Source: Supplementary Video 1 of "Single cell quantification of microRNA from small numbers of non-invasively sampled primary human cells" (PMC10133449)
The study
The authors develop a microfluidic chip for counting microRNA molecules from individual human cells. Cells are handled one at a time with an optical tweezer and later lysed, and their microRNA is measured on a printed spot by fluorescence.

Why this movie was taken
It illustrates the cell-handling (optical trapping) step. The cell is a live BEAS-2B human bronchial epithelial cell in a PDMS chip on a coated coverslip. The chip has a main microchannel, perpendicular microchannels and analysis chambers, each with a small recess the authors call a cubicle. The trap is a 1070 nm fibre laser; the methods give a working speed of 5 µm/s. Single brightfield view, greyscale, with no fluorescent marker; the methods give a 60x oil objective for all experiments. No clock or scale bar is visible in the frames supplied, and frame interval and pixel size are not stated. The file has 3152 frames but only about 200 distinct ones, so many are repeats.

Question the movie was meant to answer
What happens to the position and appearance of a single cell, relative to the chip walls, while the optical tweezer is used on it?

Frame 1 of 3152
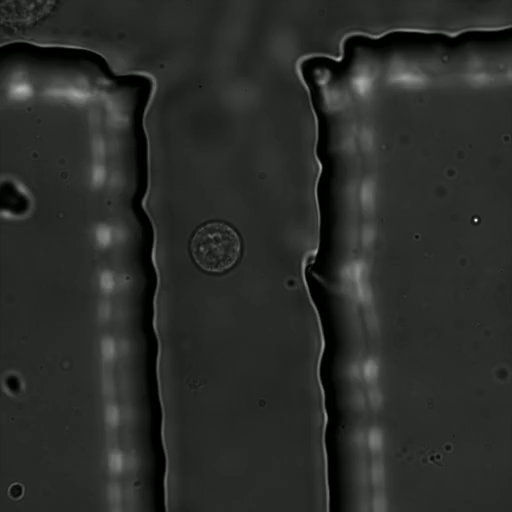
The system is a single live BEAS-2B bronchial epithelial cell in a fluid-filled PDMS channel. In culture these cells adhere and spread through integrin contacts. Once detached, they lose that anchorage, and cortical actomyosin tension, acting against internal pressure, pulls them into a sphere. This makes them easy to carry: cytoplasm and organelles have a higher refractive index than the medium, so a focused beam draws the cell toward its focus. At 1070 nm, cell and water absorb relatively little, which limits heating and photodamage. The experiment tests whether the tweezer can move one cell past the walls without sticking or injury, so that its microRNA stays inside until deliberate lysis.

At this moment the cell is rounded and lies free in what is probably a perpendicular microchannel, clear of both walls and nearer one of them. Its smooth, continuous rim, with no blebs or spread lamella, suggests an intact membrane and no obvious adhesion, though brightfield cannot prove viability. The granular interior probably reflects mitochondria, vesicles and other organelles; no nuclear boundary is clear. A second cell sits partly in view beyond the channel mouth, probably in the main channel. One frame cannot show whether the trap already holds the cell.

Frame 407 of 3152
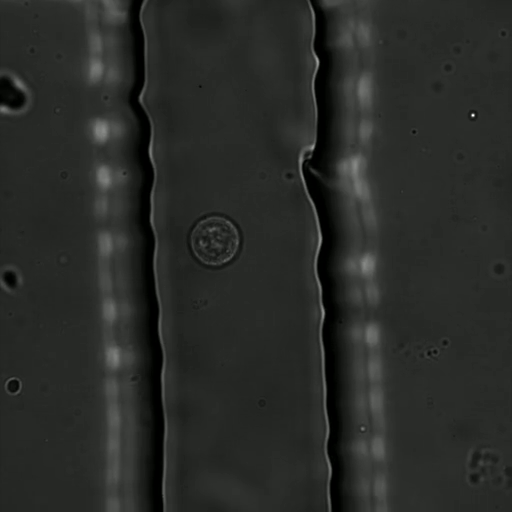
The tweezer now appears to be carrying the cell: after staying still at first, the cell travels about two of its own diameters deeper into the side channel, away from the mouth. It stays almost fixed in the field while the walls slide past, as expected if the stage moves the chip around a stationary trap. Flow alone is an unlikely cause, because a loose particle ahead of the cell shifts much less relative to the walls.

The cell also settles slightly toward the mouth, behind its direction of travel. This is probably viscous drag displacing it in the trap until the optical restoring force balances.

The cell slides freely, without a trailing tether, so it has no evident adhesion. It stays round and unblebbed, suggesting that its cortex withstands the load. Its darker rim and altered granular pattern probably reflect a small change in height or rotation; injury is not evident.

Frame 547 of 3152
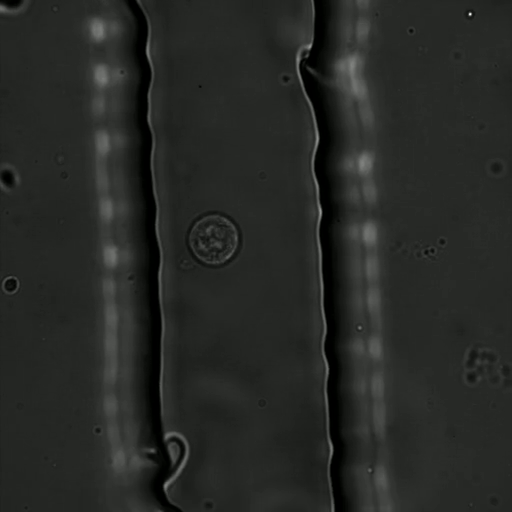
The tweezer probably still holds the cell as it carries it about two more cell diameters deeper into the side channel. The cell barely moves in the field while the wall landmarks pass, first at a steady pace and then, for the last third, half as fast again. So sharp a step points to stage control rather than cell behaviour. At the step the cell falls back slightly farther toward the mouth, as expected if viscous drag rises with speed and pulls it farther from the trap focus.

A loose particle cluster that was ahead of the cell now lies beside its trailing-wall side, almost at the rim. Relative to the walls it also advanced, by roughly 60% of the cell's travel, so the earlier argument against flow was too strong. A moving sphere drags and parts the surrounding fluid, which could explain this motion, though weak flow in the same direction remains possible. The cell still outruns the cluster, which favours trapping.

The gap to the nearer wall narrows, but the cell stays clear and round, without blebs or tethers. Its slightly coarser granular pattern and broader dark rim probably reflect small changes in height or orientation, not injury.

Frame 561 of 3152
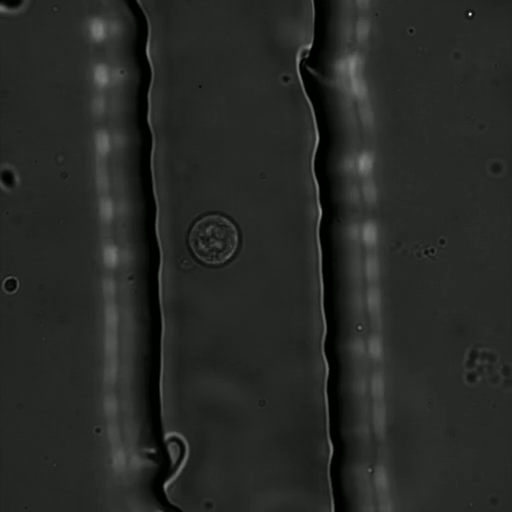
The cell shows no visible change over this short interval: it keeps its place relative to both walls and to the particle cluster beside its rim, and its outline and granular pattern are the same. Even the fine intracellular texture matches, although organelles in a live, suspended cell would normally jitter at least slightly. The two frames are therefore probably repeats of one captured image, which are common in this file.

The match cannot show that the tweezer paused, that the cell is stably held, or that the fluid is still, so the possibility of weak flow raised earlier remains open.

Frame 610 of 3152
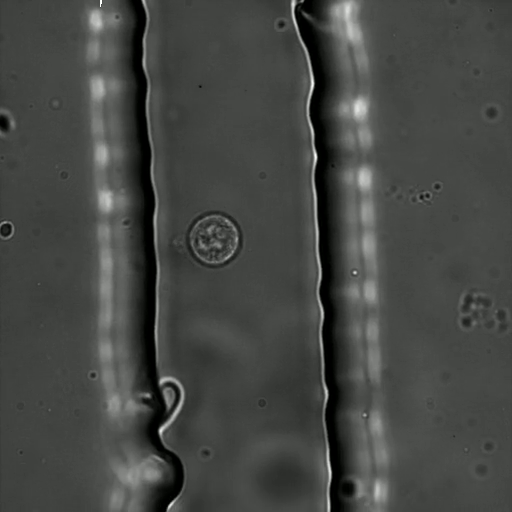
The cell is again being carried deeper into the side channel, now by about one more diameter. It holds its place in the field while the walls pass at a fairly even rate, as expected when optical force balances viscous drag.

The loose particle cluster has slipped back from the cell's front flank to level with its middle, and lies close to the rim on the side of the nearer wall. Relative to the walls it still advanced, by roughly 60% of the cell's travel, so it is probably entrained in fluid dragged along by the cell. Two other specks in the channel, farther from the cell, move almost with the walls, which argues for local entrainment over bulk flow unless they are stuck to a surface. Because the cluster keeps slipping, it is not firmly bound to the membrane.

The cell remains round and unblebbed. Its granules look crisper mainly because the whole field brightened, so a physiological change is not indicated.

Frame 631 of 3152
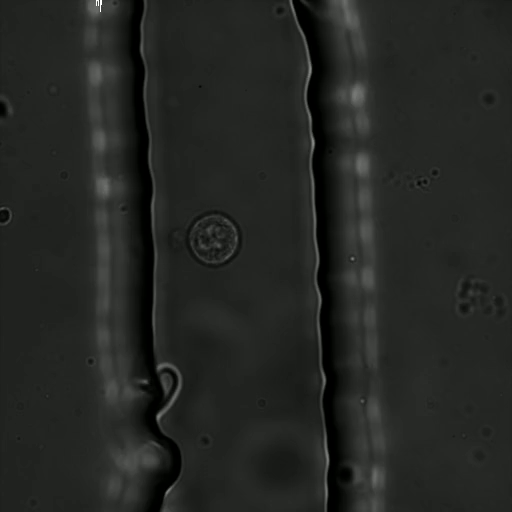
The tweezer carries the cell only about a quarter of its diameter farther into the side channel. This advance comes in the first part of the interval, and no further displacement is visible afterwards, which could be a pause or a repeated image. The cell also moves slightly away from the nearer wall, probably through stage steering, which keeps the membrane clear of a surface it might stick to.

The coarse granules keep nearly the same arrangement as the cell advances. A sphere rolling this far along the floor would turn by roughly 30 degrees and reshuffle that pattern, so the cell is more probably suspended in the trap.

The particle cluster slips just behind the cell's middle but still advances with it, while the two specks farther away track the walls, again favouring local entrainment. The cell stays round and unblebbed. Its granules look fainter as the whole field dims, supporting the earlier view that their crispness followed illumination, not physiology.

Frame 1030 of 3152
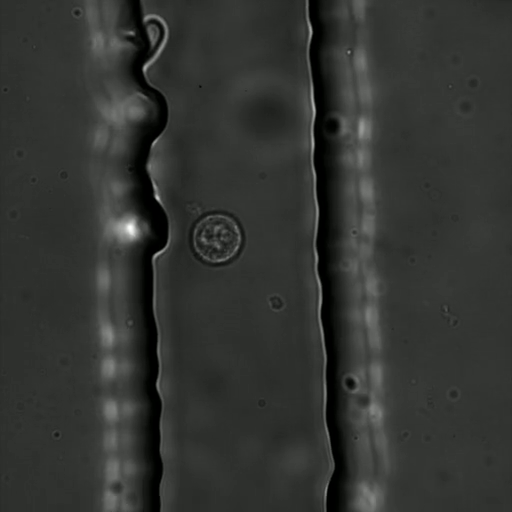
The tweezer gives the cell its longest carry so far, about six and a half of its own diameters deeper into the side channel. The pace is even until a step up at the very end, so optical force probably keeps balancing drag. The cell passes a curled flap and two wall bulges, coming within about a third of a diameter of the wall side, without evident contact, flattening or blebbing. Its cortex and membrane appear to tolerate the transport.

The particle cluster first slips to the cell's rear flank, about 55 degrees around the rim, then keeps its place there. Meanwhile the coarse granules turn in the same sense, by about 28 degrees and without changing their arrangement, and over the second half of the carry granules and cluster turn by the same small angle. The cluster has therefore probably caught on the membrane, and the cell slowly turns in the plane as one body. Drag on the cluster, or uneven drag from the nearer wall, could supply the torque. The earlier conclusion that the cluster is not firmly bound fits only its earlier slipping.

A larger particle ahead moves almost with the walls, which argues against strong bulk flow unless it is stuck. A small speck in the cell's path is carried forward at about a third of the cell's speed as the cell nears, as expected if the cell pushes fluid ahead of it, then is lost from view at the leading rim.

The crisper granules again coincide with brighter illumination.

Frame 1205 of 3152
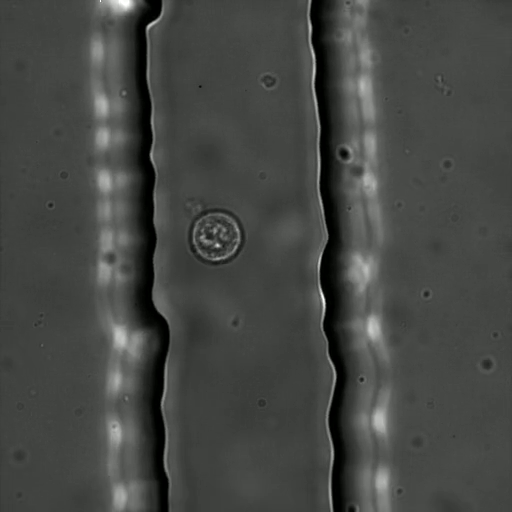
The tweezer carries the cell about four and a half more diameters deeper into the side channel. The pace is near one diameter per 36 frames and steady throughout, about half as fast again as in most of the previous carry. Viscous drag on the cell is therefore also higher, yet it shifts only slightly backward in the field, so the trap appears to have force to spare.

The particle cluster keeps the same place on the cell's rear flank throughout, without slipping. A larger particle passes within about two-thirds of a diameter of the rim yet moves almost with the walls. Unless that particle is stuck, fluid entrainment falls off quickly, and a loose adhesive link to the membrane better explains the cluster's motion. If it is attached, its fixed position suggests the cell is not rolling, and the granules show no net turn in the plane either.

The cell stays round, unblebbed and clear of the walls. Its brighter granules follow the brighter field, with no evident injury.

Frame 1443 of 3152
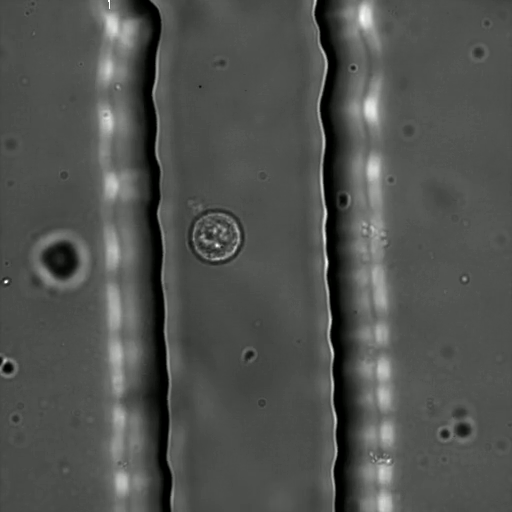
The tweezer carries the cell about six more diameters deeper into the side channel, averaging one diameter per 40 frames with no change in pace. The cell stays fixed in the field, so the trap probably still balances drag with room to spare.

A small speck in its path now gives a useful test. It lags behind the walls as the cell passes, moving forward with the cell by roughly one diameter in all: a little ahead of the cell, about half a diameter while crossing it, and a little more in its wake. It then tracks the walls again. It is therefore probably free, carried briefly by fluid around the cell, and its later motion argues against strong bulk flow. Its track crosses the cell's outline and it emerges beyond the rim without sticking, so it probably passed above or below.

The granules keep their arrangement and the cluster its place on the rear flank; rolling this far would mean nearly two turns, so the cell is more likely held suspended. It remains round and unblebbed, about half a diameter from the nearer wall.

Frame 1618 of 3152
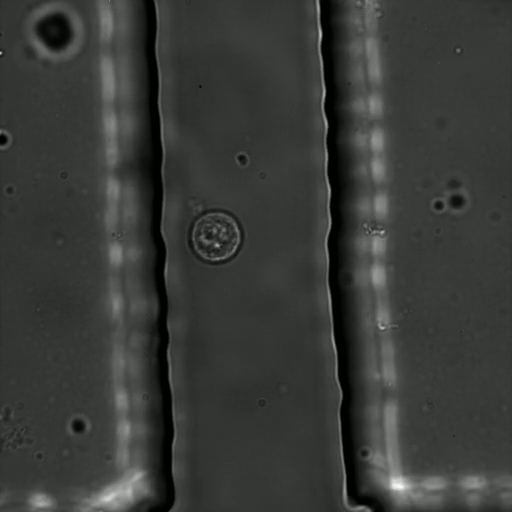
The tweezer has brought the cell about four more diameters along the side channel, near its far end. The walls now turn outward some four to five diameters ahead, probably at an analysis chamber where the cell can be isolated for lysis. The pace holds at near one diameter per 38 frames throughout.

A loose particle gives another flow test: it tracks the walls closely while well ahead, then is carried forward at roughly a sixth of the cell's speed as it passes about a fifth of a diameter from the rim. The cell also pushes it aside by nearly a third of a diameter and the fluid closing behind brings it back, as expected when viscous flow parts around a slow sphere. This supports local entrainment over strong bulk flow, probably weakened by the nearby floor or a height difference.

The cluster keeps its place on the rear flank, consistent with loose adhesion. The cell remains round and unblebbed, with its granules similarly arranged, so no cortical failure is evident; their fainter look follows the dimmer field.

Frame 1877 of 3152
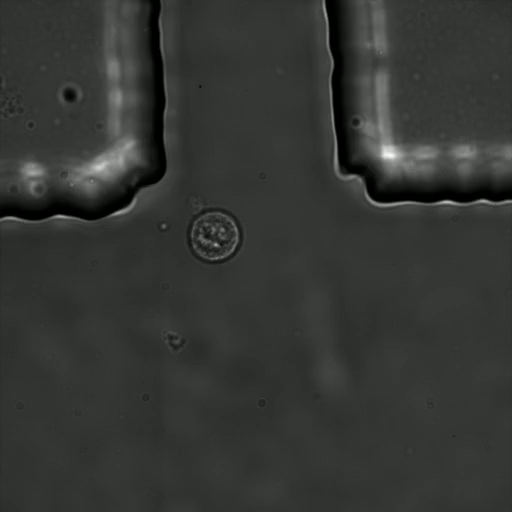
The tweezer carries the cell out of the side channel and just across the threshold of what is probably the analysis chamber: after about six more diameters, its centre lies just past the line where the walls turn outward. Bringing in one cell keeps its microRNA apart from other cells' until lysis. The pace stays near one diameter per 36 frames all the way, so drag on the cell is steady and it keeps its place in the field.

A small particle tests the fluid here. As the cell nears, it is carried forward at roughly a fifth of the cell's speed and displaced sideways by about a third of a diameter, as expected when a moving cell parts the fluid. A larger particle about two diameters ahead tracks the walls, so there is no sign of strong chamber flow, unless it is stuck.

The attached cluster and granules keep their arrangement, again arguing against rolling. The cell leaves round, unblebbed and clear of the corner, with no evident sign of injury.

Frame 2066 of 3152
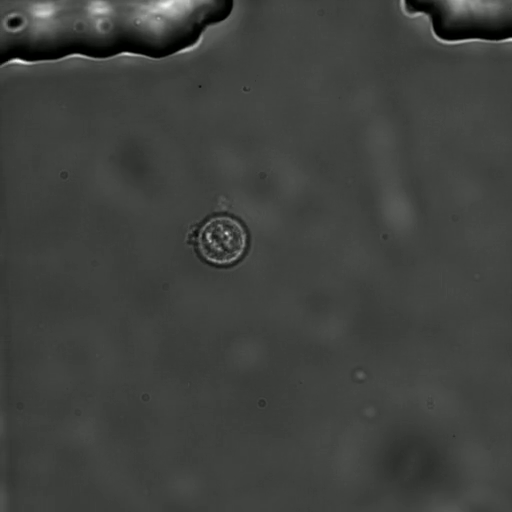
The tweezer carries the cell about three more diameters into the probable analysis chamber, and the cell picks up debris on the way. After going nearly straight in, the cell slows by about a third and veers sideways toward a larger particle in the chamber. That particle tracks the walls at first, moves partly with the cell as the gap closes, then touches the rim and stays beside it for the last third of the interval. So it was not stuck, and its earlier motion now argues more firmly against strong chamber flow. Membrane adhesion, optical attraction or simple pushing by the advancing cell could each hold it there.

As the path swings, the whole cell turns in the plane: the older cluster and the coarse granules rotate together by nearly 30 degrees, keeping their arrangement. The cluster is therefore probably attached, and the turn carries it toward the new trailing side, like a weathervane. Drag on the cluster is the likely cause, though optical torque on an uneven cell is possible. The cell remains round, without evident blebs, and injury is not evident.

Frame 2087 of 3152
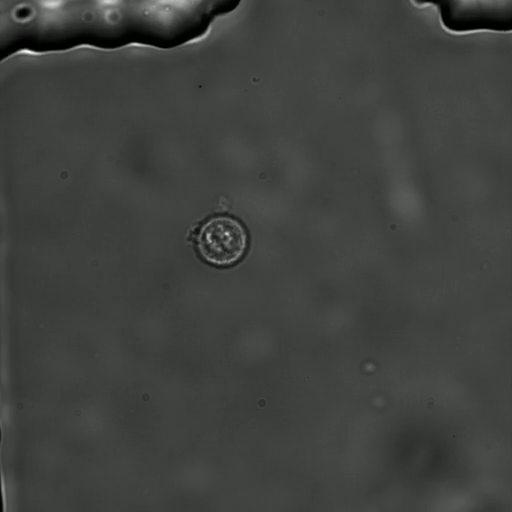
The tweezer steers the cell diagonally by only about a quarter of its diameter, in roughly equal parts deeper into the chamber and toward one side. The cell holds its place in the field while the walls shift; no motion is visible at the end, from a pause or repeated images. The chamber's rounded corner and side wall are now coming into view, still more than three cell diameters from the cell, which strengthens the identification of an enclosed analysis chamber.

Both pieces of debris travel with the cell, but not equally firmly. The older cluster on the trailing side and the coarse granules hold within a degree or two, so the earlier turning has almost stopped. The newly acquired particle on the leading side slides back along the rim by roughly six degrees. The cluster is probably bound to the membrane, while the new particle is only pressed or weakly stuck there, although so short a move cannot exclude optical attraction or fluid coupling. The round, unblebbed outline gives no sign of injury.

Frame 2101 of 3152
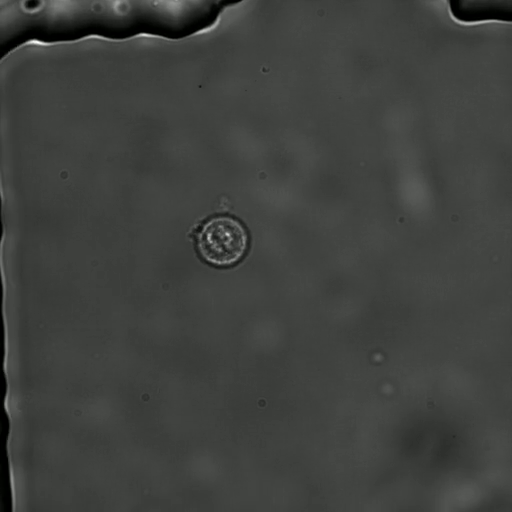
The tweezer carries the cell another quarter of its diameter along the same diagonal, in roughly equal parts deeper into the chamber and toward its side wall. The cell keeps its place in the field while the wall comes further into view, now a little over three diameters from the rim, so adhesion to it is not yet a risk.

Both pieces of debris travel with the cell. The newer one slides back around the rim by another five degrees or so, while the older cluster and the granules turn by only about a degree. The cell itself therefore hardly turns, and viscous drag probably sweeps the new debris along a membrane that holds it only weakly.

Several chamber particles track the walls, but one far from the cell drifts by slightly under a tenth of a cell diameter back toward the mouth, probably by Brownian motion or a very weak local current. No strong chamber flow is evident. The cell remains round and unblebbed, consistent with an intact membrane.

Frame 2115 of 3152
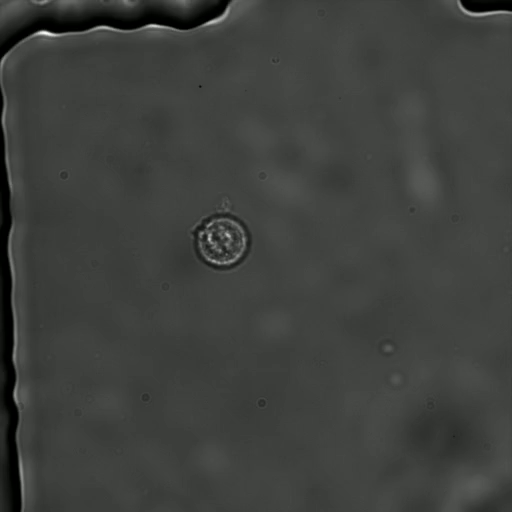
The tweezer carries the cell another quarter of its diameter along the same diagonal, deeper into the chamber and toward its side wall. The cell holds its place in the field while the walls shift; the advance comes early, with no further displacement afterwards, from a pause or repeated images. The rim remains just over three diameters from the side wall.

The debris on the leading side now lies flatter against the rim, shifted another five degrees or so toward the rear, while the older cluster turns by only a few degrees. The granules keep their arrangement and turn by about a degree. Whole-cell rotation is therefore too small to explain the shift, and drag more probably folds loosely attached debris along the membrane, partly over the cell's edge.

Suspended particles track the walls closely (the faint rings fixed in the field are probably dust in the optics), so the slight drift seen before is not repeated and a steady current is unsupported. The cell stays round and unblebbed.

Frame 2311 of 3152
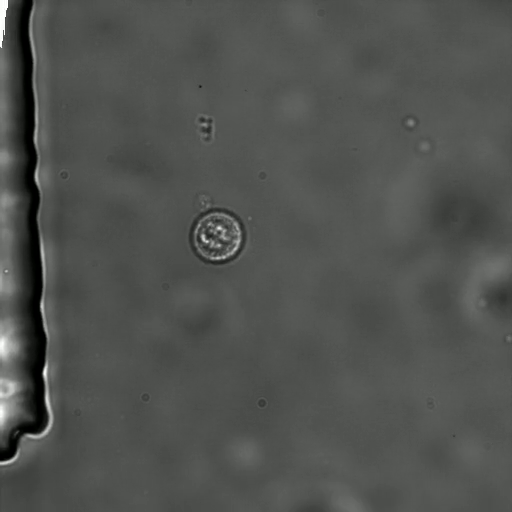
The cell sheds its newest debris as the tweezer carries it about four diameters deeper into the chamber, and about half a diameter nearer the side wall. The sideways steering comes early. The carry then turns nearly straight and speeds up from about two-thirds pace to one diameter per 42 frames. As pace rises, the dark particle slides around the rim to the rear, then lets go. Higher viscous drag probably overcame a weak contact, so the earlier suggestion of membrane adhesion is weakened for this particle.

As the path straightens, the whole cell turns back: granules and older cluster rotate together by about 26 degrees, opposite to the turn made when the cell first veered. The shed particle slid the other way, so it was slipping over the membrane, while the cluster is probably bound to it. A turn that follows the direction of travel supports drag on the cluster as its cause.

Once free, the particle still follows at roughly a fifth of the cell's speed on average, and less as it falls behind, probably entrained in the wake. The rim left behind is smooth, round and unblebbed, with no trailing tether, so no membrane injury is evident. Ahead, the side wall turns outward about 3.5 diameters away, possibly at the cubicle.

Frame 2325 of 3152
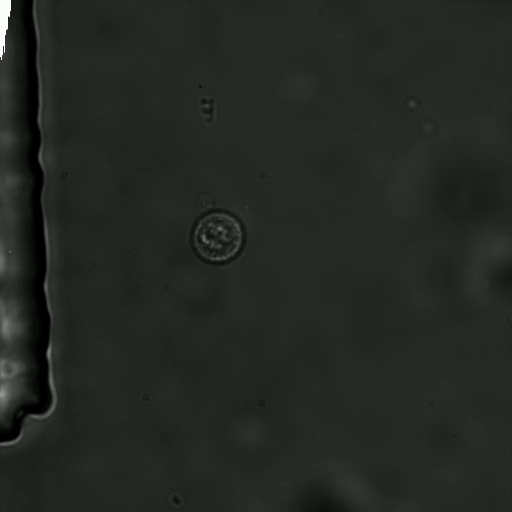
The tweezer keeps towing the cell straight toward the possible cubicle. The cell advances a little over a third of its diameter and edges slightly nearer the side wall, at about the previous pace. The outward turn in that wall is now about three diameters ahead.

The shed particle now tracks the walls almost as closely as distant particles do. It has dropped out of the fluid the cell drags along, which supports wake entrainment rather than a hidden tether. A tiny speck close to the rear flank still moves forward at roughly half the cell's speed and slips inward behind it, as expected where fluid closes behind a moving body.

The older cluster keeps its place on the rear, and the coarse granules keep their arrangement, so the cell shows no clear turning and the cluster probably remains attached. The field dims sharply, so the fainter granules are not a sign of changing physiology. The cell stays round and unblebbed, still about two and a half diameters from the side wall.

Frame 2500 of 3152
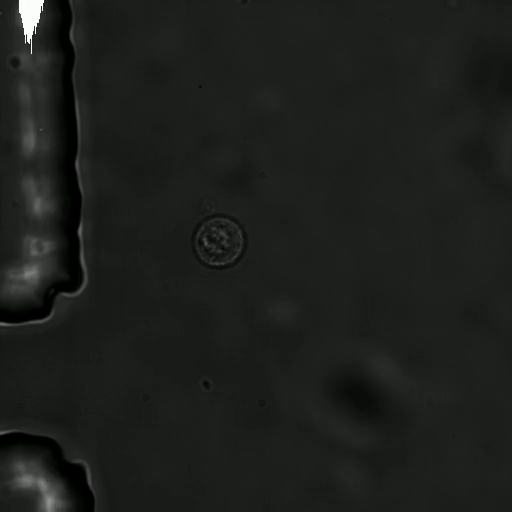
The tweezer brings the cell to a halt short of what is probably the cubicle entrance, now visible as a gap in the side wall about two cell diameters wide. The cell advances a little over two diameters and steers about half a diameter nearer that wall, mostly early on. The carry then runs straight, quickens, and slows to a stop with the cell about one and a half diameters short of the gap's near edge. The walls then hold still while the field dims, so this is probably a real pause rather than a repeated image.

As the motion stops, the cell shifts forward by slightly under a tenth of its diameter and stays there. That is expected if viscous drag had held it behind the trap focus and the optical force recentres it, supporting the earlier drag explanation.

Particles ahead and behind nearly track the walls, so no strong flow from the opening is evident. The older cluster stays at the rear even at rest, favouring a loose attachment over wake entrainment. The cell remains round and unblebbed.

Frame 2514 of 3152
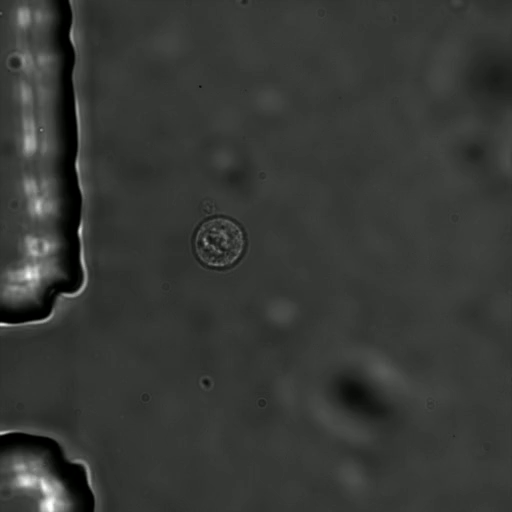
The cell stays at rest about one and a half diameters short of the probable cubicle entrance, with its distance to the walls unchanged. The field brightens while everything holds still, so this is a newly captured image and it supports the earlier reading of a real pause. At rest the cell bears little viscous drag. Its position alone cannot show whether the trap is still holding it or it is simply sitting in still fluid.

The dark particle ahead of the cell shifts by only about a twentieth of a cell diameter, toward the cell. Brownian motion or a very weak current could explain that, and it argues against strong flow from the opening.

The older cluster keeps its place on the side facing the mouth, consistent with loose attachment. The coarse granules keep their arrangement, so the cell has not visibly turned, and their crispness follows the brighter light. The rim remains round and unblebbed, with no sign of spreading or injury.

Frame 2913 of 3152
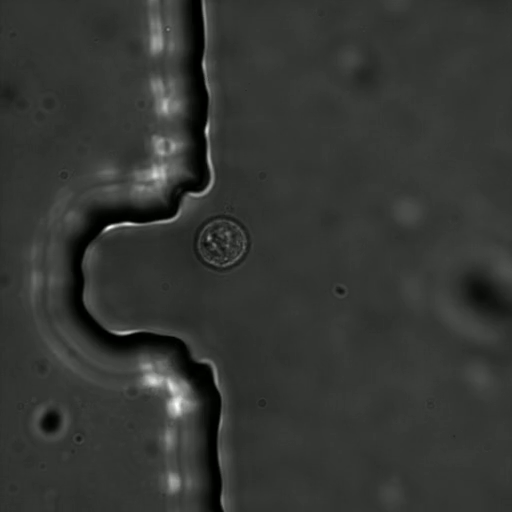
The tweezer resumes the carry and brings the cell to the mouth of the recess, whose closed, rounded end now firmly supports calling it the cubicle. A blind pocket probably shelters a cell from stray flow once the trap releases it. The cell covers about three diameters, moving first toward the side wall, then more deeply along the chamber, then mainly toward the wall again. This indirect route averages roughly a third of the earlier pace, and the cell's leading edge now crosses the entrance, about half a diameter clear of the near corner.

The cell turns in the plane as it is steered. The coarse granules rotate as a unit by nearly 20 degrees, and the older cluster, now fainter, shifts the same way by 20 to 30 degrees, away from the wall being approached. Midway, while the route runs more along the chamber, the granules swing back several degrees. This turning with the direction of travel probably comes from drag on the attached cluster, though optical torque could contribute.

The dark free particle drifts about a fifth of a diameter deeper and away from the wall, perhaps from displaced fluid, a weak current or Brownian motion. The cell stays round and unblebbed.

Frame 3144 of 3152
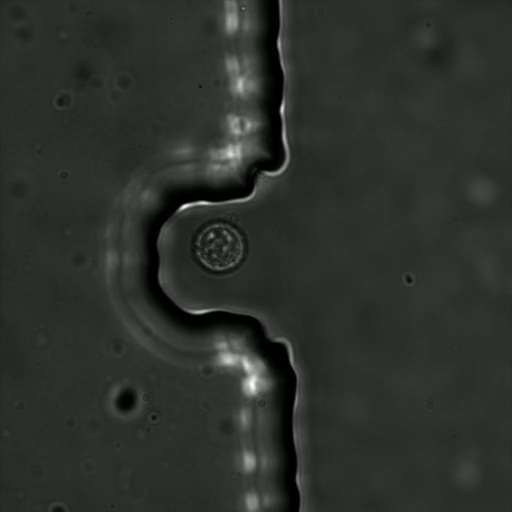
The tweezer completes the delivery: the whole cell now lies inside the cubicle. It first moves about a third of a diameter sideways, away from the near corner, then goes almost straight in, about one and a half diameters in all, and stops. As the stage halts, the cell shifts forward by about a twentieth of its diameter, as expected if drag had held it behind the trap focus. The cell sits about two-thirds of a diameter from the rear wall, clear of both sides. Neither trap release nor lysis is visible.

The older cluster, faint but still at the rim, moves roughly 20 degrees toward the cubicle mouth, now the rear. The coarse granules turn by about the same angle in the same sense, so the cell probably turns as one body and again brings its attached cluster toward the trailing side. A further small change in the granules near the end could be a tilt or height change.

The free particle outside drifts about a fifth of a diameter, again deeper into the chamber, so a very weak current is more plausible than before. The cell ends round and unblebbed, without visible spreading, consistent with an intact membrane keeping its microRNA inside, though brightfield cannot test for leakage.

